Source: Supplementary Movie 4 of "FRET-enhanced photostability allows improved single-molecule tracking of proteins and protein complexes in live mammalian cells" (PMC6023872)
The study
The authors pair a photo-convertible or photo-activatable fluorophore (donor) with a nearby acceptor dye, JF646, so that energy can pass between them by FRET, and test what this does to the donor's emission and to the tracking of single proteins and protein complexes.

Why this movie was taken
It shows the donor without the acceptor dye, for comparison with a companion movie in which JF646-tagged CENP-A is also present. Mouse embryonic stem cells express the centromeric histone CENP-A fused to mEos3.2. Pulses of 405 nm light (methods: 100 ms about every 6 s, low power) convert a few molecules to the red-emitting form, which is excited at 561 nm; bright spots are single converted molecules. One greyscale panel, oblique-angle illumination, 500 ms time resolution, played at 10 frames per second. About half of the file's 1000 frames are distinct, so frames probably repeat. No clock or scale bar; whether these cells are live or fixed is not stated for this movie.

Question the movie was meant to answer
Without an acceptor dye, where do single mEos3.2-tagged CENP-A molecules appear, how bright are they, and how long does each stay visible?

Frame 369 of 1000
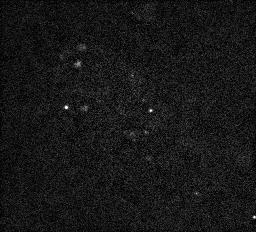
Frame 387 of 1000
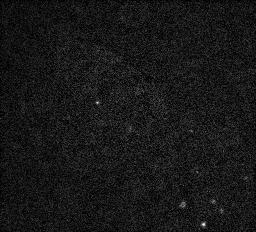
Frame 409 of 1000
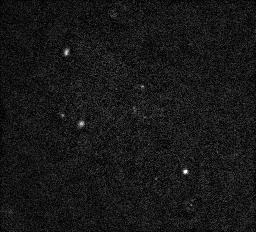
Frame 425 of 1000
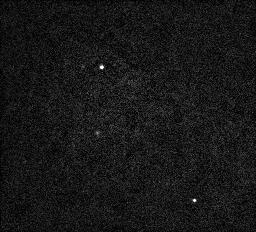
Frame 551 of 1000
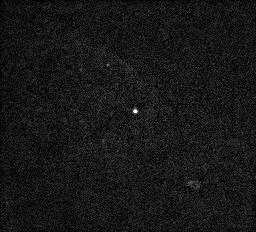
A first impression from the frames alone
Two very long uninterrupted emissions do not fit the decay of the other labels, suggesting a second emitter population. Seen: the notes measure a mean run of 1.5 exposures over roughly 1,200 events, with about 70% lasting one exposure, yet one copy is lit for about 14 consecutive exposures and another for 13. Inference: a single exponential with that mean continues with a chance of about one third per exposure, so 13 in a row would be expected far less than once in 1,200 events. Candidates are a long-lived mEos3.2 state, several copies overlapping in time at one centromere, weaker local excitation (the 14-exposure one is dim), or a contaminant. It matters because a few long-lived donors could imitate a protective effect of an acceptor dye when mean track lengths are compared between movies.

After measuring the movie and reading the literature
A few tags glow longer than most
Three of 2,094 bursts of light from the tag on a centromere protein lasted 13 or more half-second exposures, but so did 4 of 1,272 from the tag alone on glass, and the source paper already plots such long bursts, so no second kind of emitter is needed.

What cannot be tested comes first. There are no untagged cells, and the glass control was filmed on another microscope under weaker light, so the cause of long emissions is open.

CENP-A, the histone that marks centromeres, carries a tag switched to its red form a few molecules at a time. Most emissions last one half-second exposure. Two long ones were flagged, and both are real: one in the upper nucleus, lit for fourteen exposures and flickering, and one in the lower right, lit for thirteen, bright and sharp-edged. No frames are duplicated. Three of 2,094 runs reach thirteen, where a single exponential predicts essentially none. The third is out of focus; runs of 12, 12, 10 and 10 fill in the tail.

A second emitter population does not follow. The tag alone on glass gives 4 of 1,272 such runs, not detectably different (Fisher P 0.44, low power). A smooth spread of rates fits this movie better than two classes in six of six settings. When tracks are built much as the authors build them, joining one-exposure gaps, 13 of 317 are that long against 6 expected; among bright tracks 9 of 193 against 4.8, and one exponential is then the preferred model. Length does not follow brightness.

Some measurements cut against a simple account. Missed detections alone cannot make the tail in simulation. The gap-joined excess persists in this movie (P 0.009) but not on glass or in the acceptor-dye cells, so a small cell-specific part, such as copies overlapping at one centromere, is possible; the flickering upper site does light up again later. Glass molecules received about a third of the light yet show a similar tail, which is unexplained.

The source paper already plots these emissions: donor-only CENP-A to about 14.5 seconds from some 18,000 tracks, and the tag on glass to about 24. Another donor-only set in its supplement ends near 6.5 seconds, so tails vary between datasets. Its cells are listed as fixed. Independent work on lipid bilayers found brief, repeatedly blinking emission for this tag.

The worry that long donors could mimic acceptor protection is minor on glass, where the acceptor doubles mean track length. In cells it is less negligible: dropping the longest one percent changes the mean by 0.09 seconds, against a difference of 0.32 between the two movies. An unexplained 2.08-exposure rhythm means that seconds rest on the stated timing.

The observation stands; the second population is unsupported. Only a component test of one supplementary movie is new.

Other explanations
(a) Discrete second emitter state: about 5%. For: two components beat one without gap joining (delta BIC 79). Against: the continuum fits better with fewer parameters in 6 of 6 settings here; for bright gap-joined tracks one exponential has the lowest BIC. In Movie 5 two components win one of six settings (5801.8 against 5808.0). 
(b) Overlap of several copies at one site: about 8% as the main cause, perhaps 30% for run A alone. For: A fluctuates and its site lights again at 249, 737-763 and 807; events recur within 2 px and 30 exposures for 8 of 10 runs >=8, though also for 61% of bright singles. Against: B is mostly one level with sharp edges (two dips, at 623-625); long runs occur on glass. 
(c) Weak local excitation (dim = long): about 4%. Against: Spearman of length and brightness 0.05, P 0.44 for runs >=3; B is brighter than 88% of events. For: runs of 5 or more are not brighter than shorter ones, and A lies at the 42nd percentile. 
(d) Contaminant or autofluorescence: about 3%; untestable without untagged cells. 
(e) Repeated frames: excluded.

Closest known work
Nearest: PMC6023872 (source, opened) plots the same donor-only emissions; what remains new is only a component test and gap-rule comparison of one supplementary movie. PMC7536177 (opened): mEOS3.2 on bilayers with PFA, mean emissive state 1.89 frames, 3.05 gaps and 6.48 detections per molecule; same short-biased, repeatedly blinking behaviour, at 2 ms exposures and not on CENP-A; no long-tail fit in the passages read. PMC4051587 (opened in passages): Dendra2 in fixed cells, where dipole orientation, beam profile and local environment must be allowed for when measuring bleaching; supports a spread of rates, for another protein. PMC10933604 (search abstract only): mEos4b green state has two conformations; a lead, not a test.

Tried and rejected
Duplicate frames: none. Threshold breaks alone: simulated, insufficient. Dim = long: no correlation. Region: 4 runs >=8 of 1,397 events in the upper nucleus, 4 of 418 lower right; small numbers, higher fraction lower right, not pursued. Pulses: run starts and mean intensity show a period near 2.08 exposures in Movie 4, and mean intensity in Movie 5, not the stated 12; unexplained, and it could mean frame skipping, so all seconds rest on the stated 0.5 s. Imitating protection: trimming the longest 1% moves the donor-only mean only from 2.36 to 2.27 s. Movie 5 averages just 2.68 s, so in cells the trim (0.09 s) is about a quarter of the difference between movies (0.32 s); on glass the acceptor effect (2.87 to 5.77 s) is far larger. Withdrawn from my first version: that the bright-run excess nearly disappears (9 of 193 against 4.8 expected remains), and that trimming shows long donors cannot matter in cells.

